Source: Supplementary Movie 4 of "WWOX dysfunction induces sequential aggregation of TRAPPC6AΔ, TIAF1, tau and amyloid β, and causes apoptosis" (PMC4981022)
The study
The authors express fluorescently tagged TRAPPC6AΔ (TPC6AΔ, an isoform of a vesicle-trafficking protein that lacks 14 amino acids near its N terminus) and the tumour suppressor WWOX in cultured cells. They use time-lapse and FRET microscopy to test how the growth factor TGF-β1 affects the two proteins and the cells.

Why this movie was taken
It follows tagged TPC6AΔ in live COS7 cells (monkey kidney fibroblasts) transiently expressing EYFP-TPC6AΔ together with ECFP-WWOX and exposed to TGF-β1 (5 ng/ml). A companion movie shows cells without TGF-β1, and another uses a TPC6AΔ point mutant. A single fluorescence channel is shown in green; it is most likely EYFP-TPC6AΔ, but neither the caption nor a label in the frames says so. One panel, one bright cell, 25 frames. No clock or scale bar is printed, and the frame interval is not stated.

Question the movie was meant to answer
Does the distribution of TPC6AΔ within the cell change during exposure to TGF-β1, and if so, where and when?

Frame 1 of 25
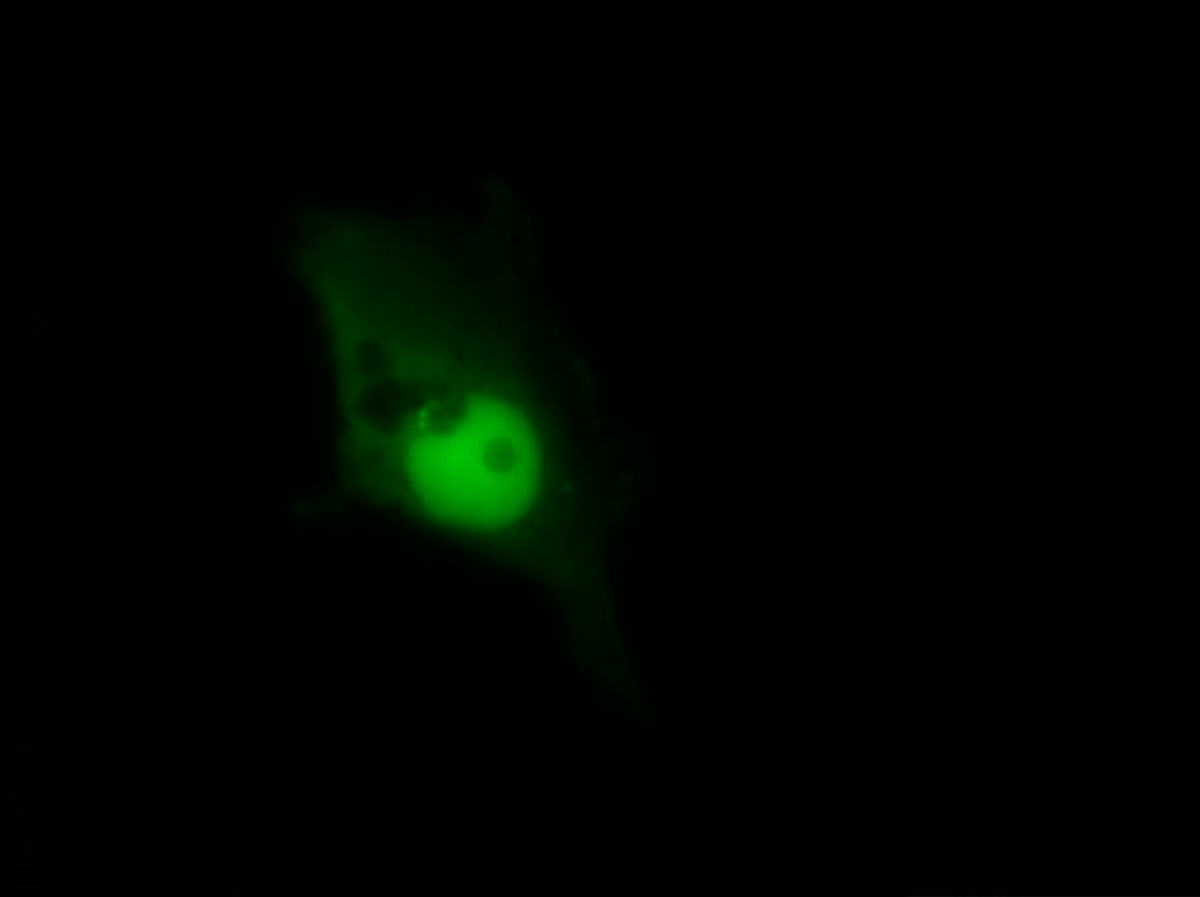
This COS7 fibroblast holds most of its tagged protein, probably EYFP-TPC6AΔ, in the nucleus. The nucleoplasm is bright and smooth, while a round nucleolus stays dimmer, suggesting that the protein is largely dissolved in the nucleoplasm and enters or binds the dense nucleolus poorly. The spread cytoplasm contains much less, although the nucleus is also the thickest part of the cell and so looks somewhat brighter in a widefield view.

TRAPPC6A normally belongs to the TRAPP complexes, which help tether vesicles and activate Rab GTPases along the ER–Golgi route, so a mainly nuclear pool is not what that role alone predicts. The fusion, roughly 45 kDa, is near the size that can diffuse slowly through nuclear pores; its enrichment suggests import or retention, possibly exaggerated by overexpression.

Large dark compartments beside the nucleus exclude the protein and are probably vacuoles; one appears to press into the nucleus, giving it a notch. A few bright puncta at that notch could be vesicles, Golgi-associated membrane or small aggregates.

TGF-β1 signals from surface receptors through Smads and other pathways. The experiment asks whether it shifts TPC6AΔ between nucleoplasm, nucleolus, cytoplasm and puncta, with WWOX co-expressed. This single frame provides the starting distribution, not a response.

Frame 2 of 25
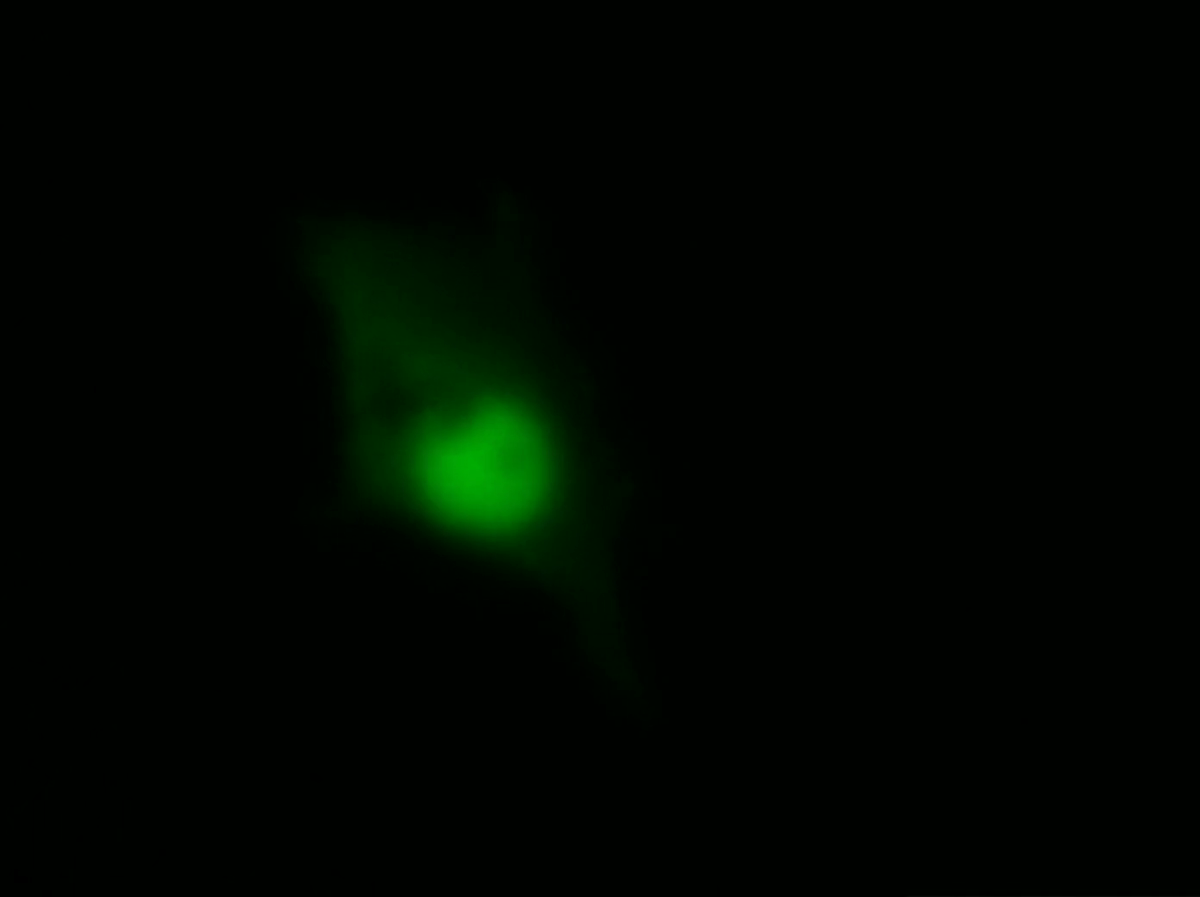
The cell still keeps most of its tagged protein, probably TPC6AΔ, in the nucleus, and no redistribution can be claimed over this interval. The nucleus remains far brighter than the spread cytoplasm, which has not brightened as it should if a large share of the nuclear pool had been exported. The nucleus also keeps its notch, so the neighbouring vacuole-like compartment is probably still pressing against it.

The nucleolus is now only faintly dimmer than the nucleoplasm, and the puncta at the notch can no longer be made out. It would be tempting to read this as protein entering the nucleolus and vesicles or aggregates dispersing, but the nuclear rim and cell edges blurred at the same time, so loss of focus explains both. Defocus also spreads nuclear light over its surroundings, making any small leak into the perinuclear cytoplasm undetectable here. Whether TGF-β1 has begun to act on nucleolus or puncta needs a sharper frame.

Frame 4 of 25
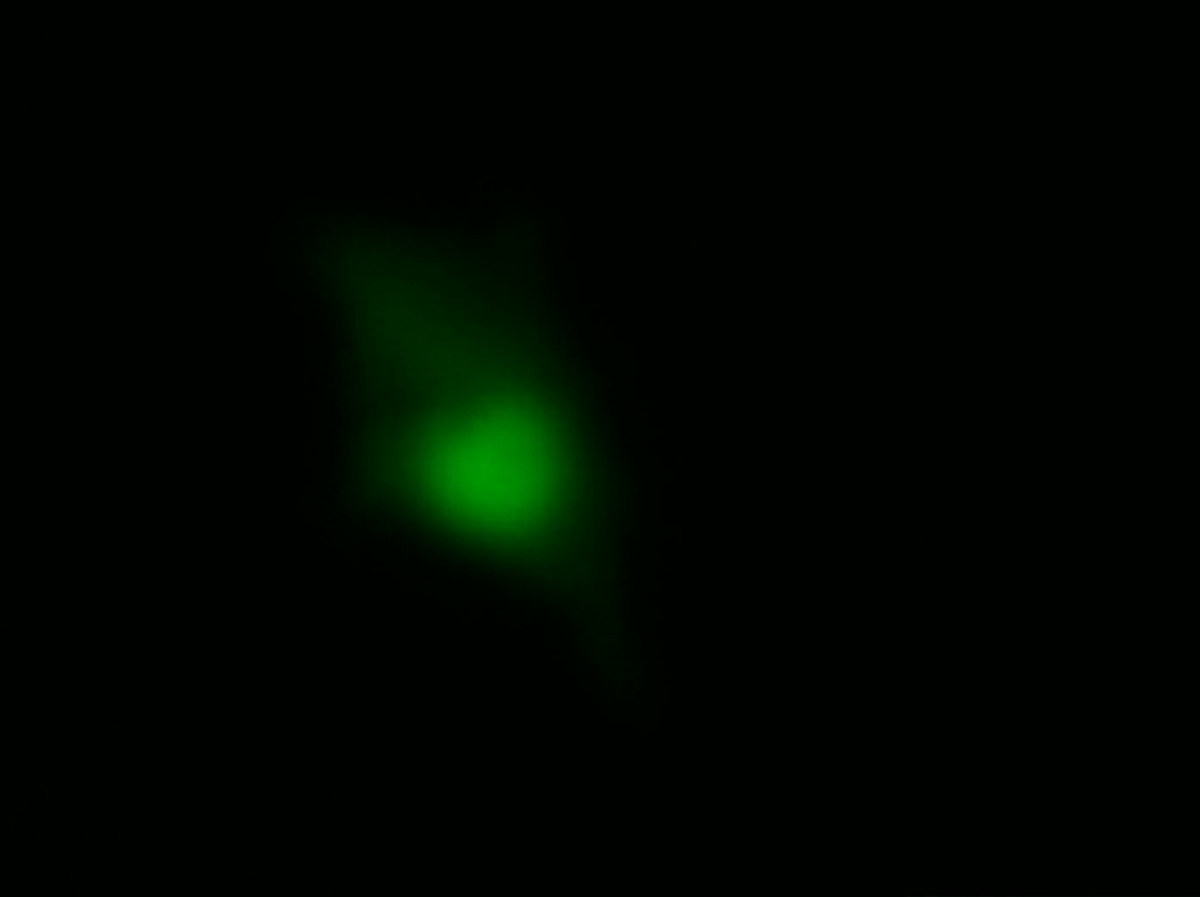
The cell still concentrates the tagged protein, probably TPC6AΔ, in its nucleus, and I see no convincing redistribution in response to TGF-β1. The nuclear signal falls modestly and spreads into a wider halo, which could suggest export. But export on that scale should also raise the signal in the far cytoplasm, and the spread arms stay about as dim as before. The nucleolus, the nuclear notch and the vacuole-like space beside it all fade gradually along with the cell's outer edges. Deepening defocus explains this better than protein filling the nucleolus or the vacuole collapsing, and some bleaching may add to the dimming.

The cell keeps its elongated, spread outline, so it has not rounded up or detached, although a slight rise or contraction could contribute to the focus loss. Nuclear retention therefore still outweighs any net export, but small exchanges across the envelope, or within the nucleus, cannot be judged here.

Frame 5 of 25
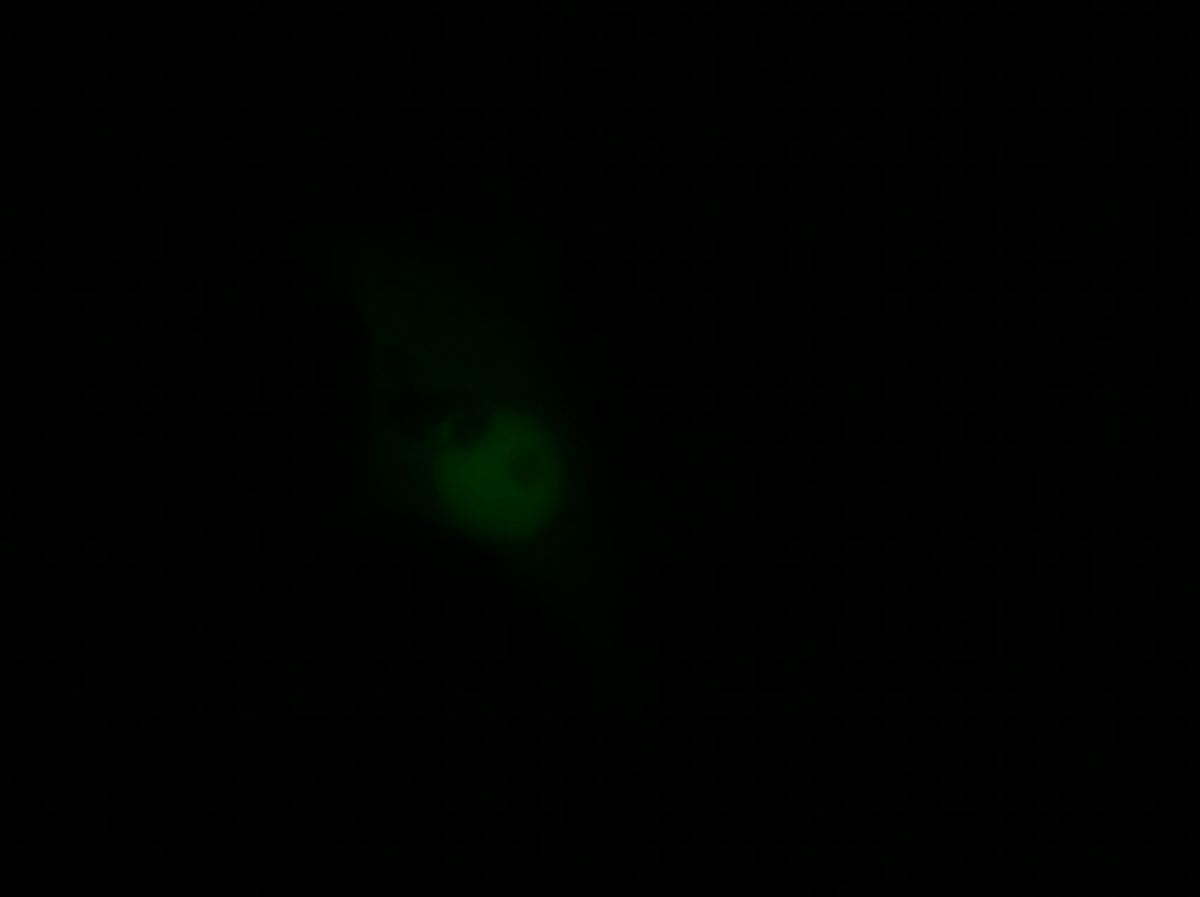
The cell still holds the tagged protein, probably TPC6AΔ, mainly in its nucleoplasm, and the nucleolus still largely excludes it. With focus restored, the round nucleolus is clearly dimmer again, the vacuole-like compartment still indents the nucleus, and a small bright patch persists on that compartment's flank, where the puncta lay. This supports defocus as the reason these features faded earlier: the nucleolus had not filled with protein, nor had the vacuole collapsed. The patch's persistence favours a membrane-associated or aggregated pool over freely diffusing protein, though its identity remains unknown.

Nucleus and cytoplasm both dim sharply in this single step. Export would brighten the cytoplasm as the nucleus faded, and a leaking plasma membrane should empty the cytoplasm first. A change in illumination or exposure is most likely, perhaps with bleaching; acid quenching of EYFP or protein loss cannot be excluded. So far, TGF-β1 exposure has produced no demonstrable relocation, although small cytoplasmic changes would be hard to detect at this signal level.

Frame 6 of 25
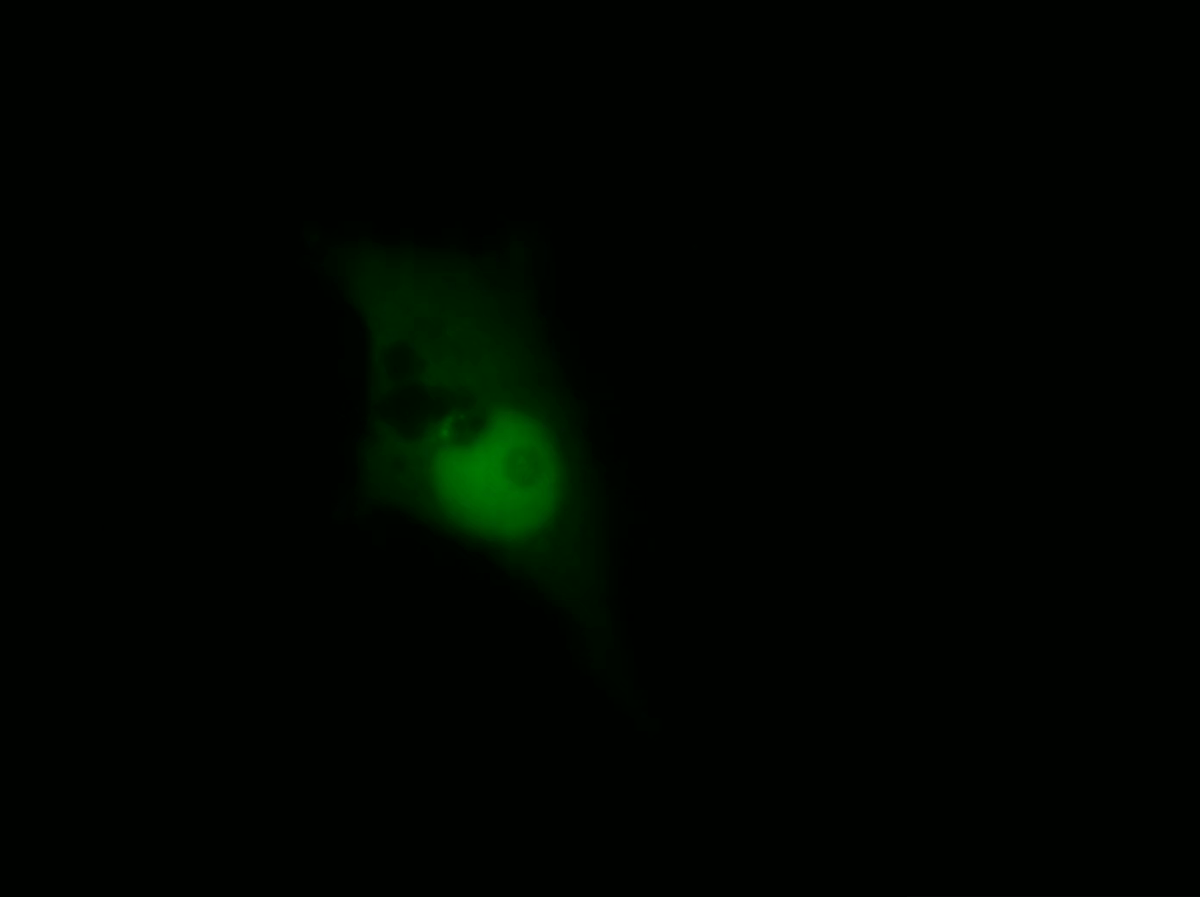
The cell still keeps the tagged protein, probably TPC6AΔ, mainly in the nucleoplasm, and most of the sharp dimming in the last frame was not lasting loss of protein. Nucleus, cytoplasm and perinuclear patch brighten together, as they would after a temporary change in illumination or exposure; new synthesis is unlikely to refill every compartment at once. Recovery is incomplete, with the nucleoplasm near 60–70% of its level in frame 1, so bleaching or a different exposure may remain.

The patch resolves into a short arc of puncta along the vacuole-like compartment, suggesting protein on its membrane or on vesicles or Golgi elements against it, though trapped aggregates would look similar. The nucleolus now excludes the protein less: its centre rises from about 0.69 to 0.76 of the adjacent nucleoplasm and carries faint texture. That may be the first nucleolar entry, but slight blur admitting nucleoplasmic light could do the same.

Compared with frame 1, the thin fringe along the cell's flank has withdrawn and the outer side of the nucleus lies closer to the vacuoles, so a retraction began during the blurred interval.

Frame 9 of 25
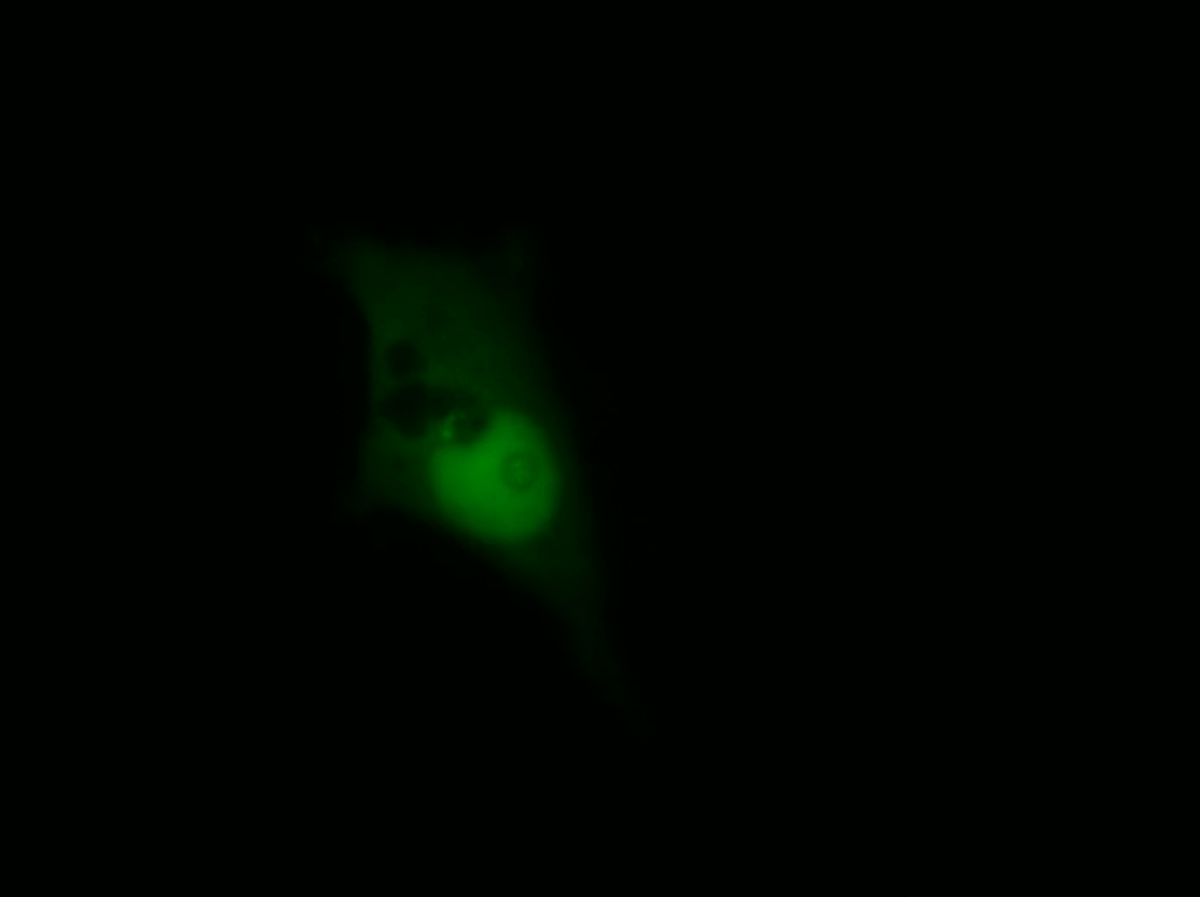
The tagged protein, probably TPC6AΔ, now appears to be gathering at discrete sites inside the nucleolus, the first change that looks like relocation. The faint texture of frame 6 strengthens step by step into several small foci, while the surrounding nucleolar zone stays dimmer than the nucleoplasm. Nucleoplasmic light from above or below, which I offered earlier, would give a smoother haze, so it now explains the foci poorly. Local binding is likelier, perhaps in a nucleolar subcompartment such as the fibrillar centres, though no marker identifies one.

A slow focus shift could still reveal foci already present, but the puncta beside the vacuole-like compartment stay about as sharp as before, which argues against a large one. The nucleoplasm stays bright, so only a small share need have moved. The nucleus and the cell's flank beside it shift slightly toward the stationary vacuoles, possibly a mild retraction. Without the control, TGF-β1 cannot be named as the cause.

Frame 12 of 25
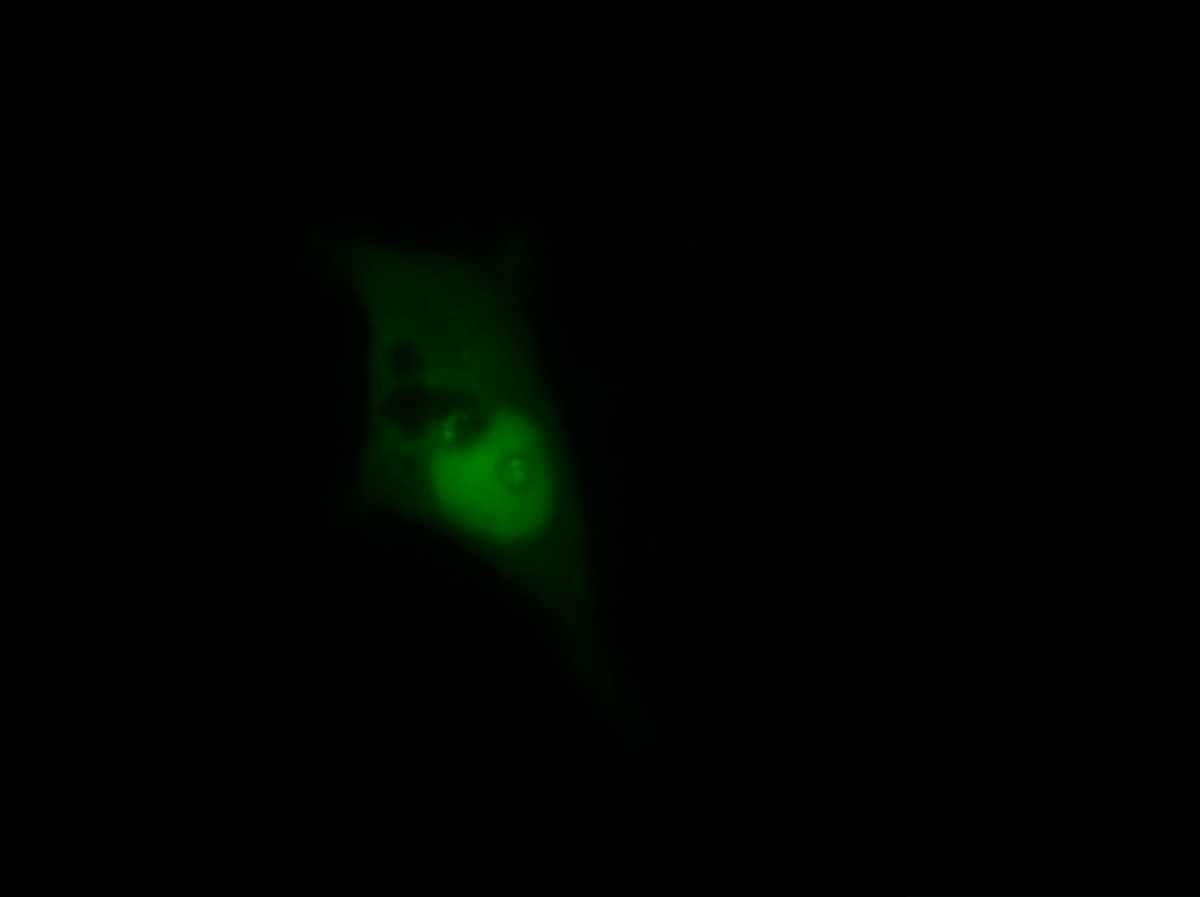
The tagged protein, probably TPC6AΔ, keeps building up inside the nucleolus. The foci brighten with each frame, and the strongest now exceeds the surrounding nucleoplasm. A dim rim persists, so protein is not flooding the nucleolus evenly; it probably binds at internal sites, fed by diffusion from the large nucleoplasmic pool, which need lose little to supply them. In other cells, nucleolar proteins exchange within seconds to minutes, so a gradual rise would more likely reflect changing binding sites or affinity than slow delivery.

The puncta beside the vacuole-like compartment also sharpen and brighten, and a few faint specks appear in the cytoplasm. This weakens my earlier argument against refocusing, which could account for part of both changes. Vesicle recruitment or aggregation is also possible.

The nucleus narrows slightly as its outer side and the adjacent cell flank draw toward the vacuoles, extending the mild retraction. Bulk nuclear export is still not evident, and TGF-β1's role remains untested here.

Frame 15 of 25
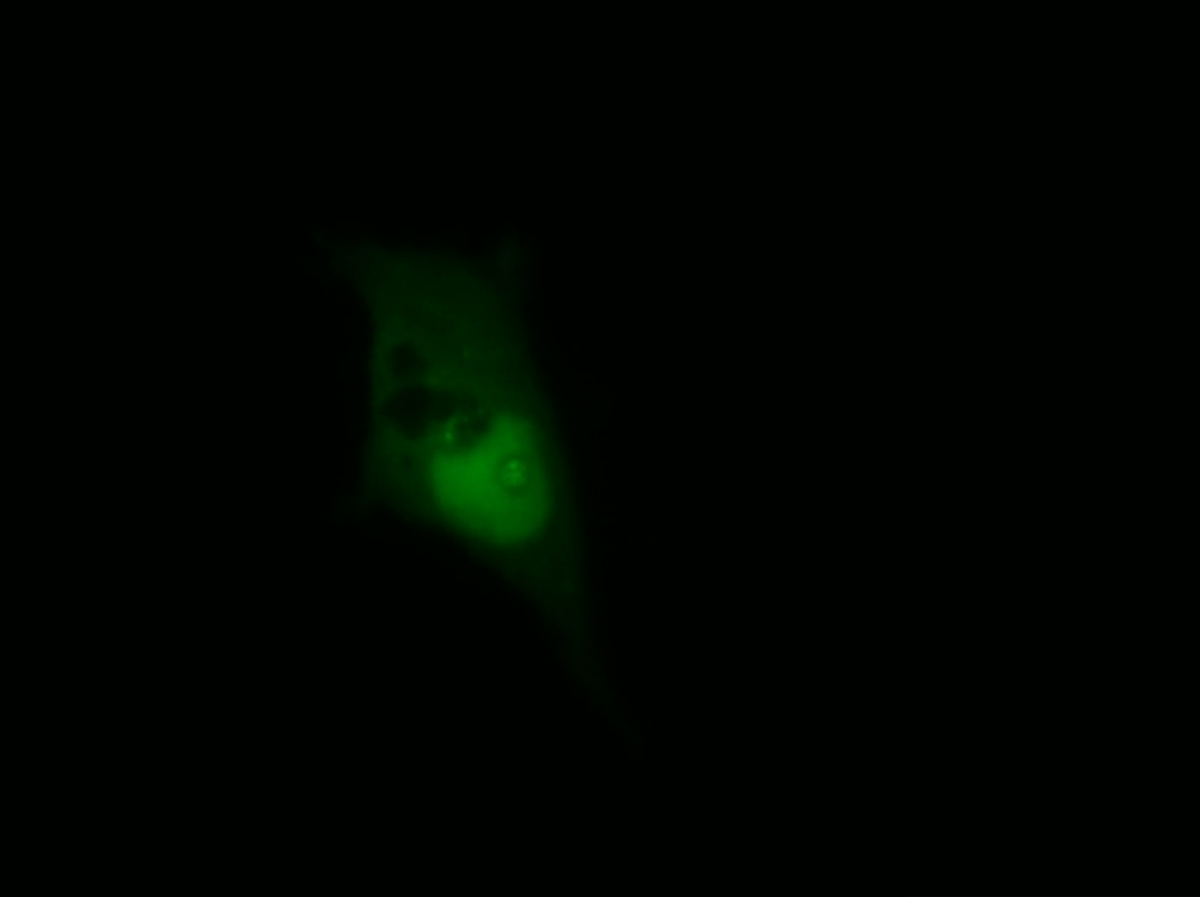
The tagged protein, probably TPC6AΔ, is now occupying more of the nucleolar interior, not just brightening at its first sites. The few separate foci of frame 12 widen and gain neighbours, merging into a granular cluster inside a rim that stays dim. The protein is therefore probably binding more internal sites while the outer nucleolar zone, perhaps the granular component, still accepts little of it. The main punctum beside the vacuole-like compartment does not brighten alongside, so refocusing alone explains the nucleolar change less well, although a few new faint specks along that compartment's edge could still reflect a small focus shift.

The nucleoplasm remains the largest pool and the cytoplasm does not brighten, so the redistribution is within the nucleus, with no evident bulk export. The nucleus and adjacent cell flank keep drawing inward while the vacuoles stay put, so slow retraction continues; whether it is linked to the nucleolar build-up, or to TGF-β1, is unknown.

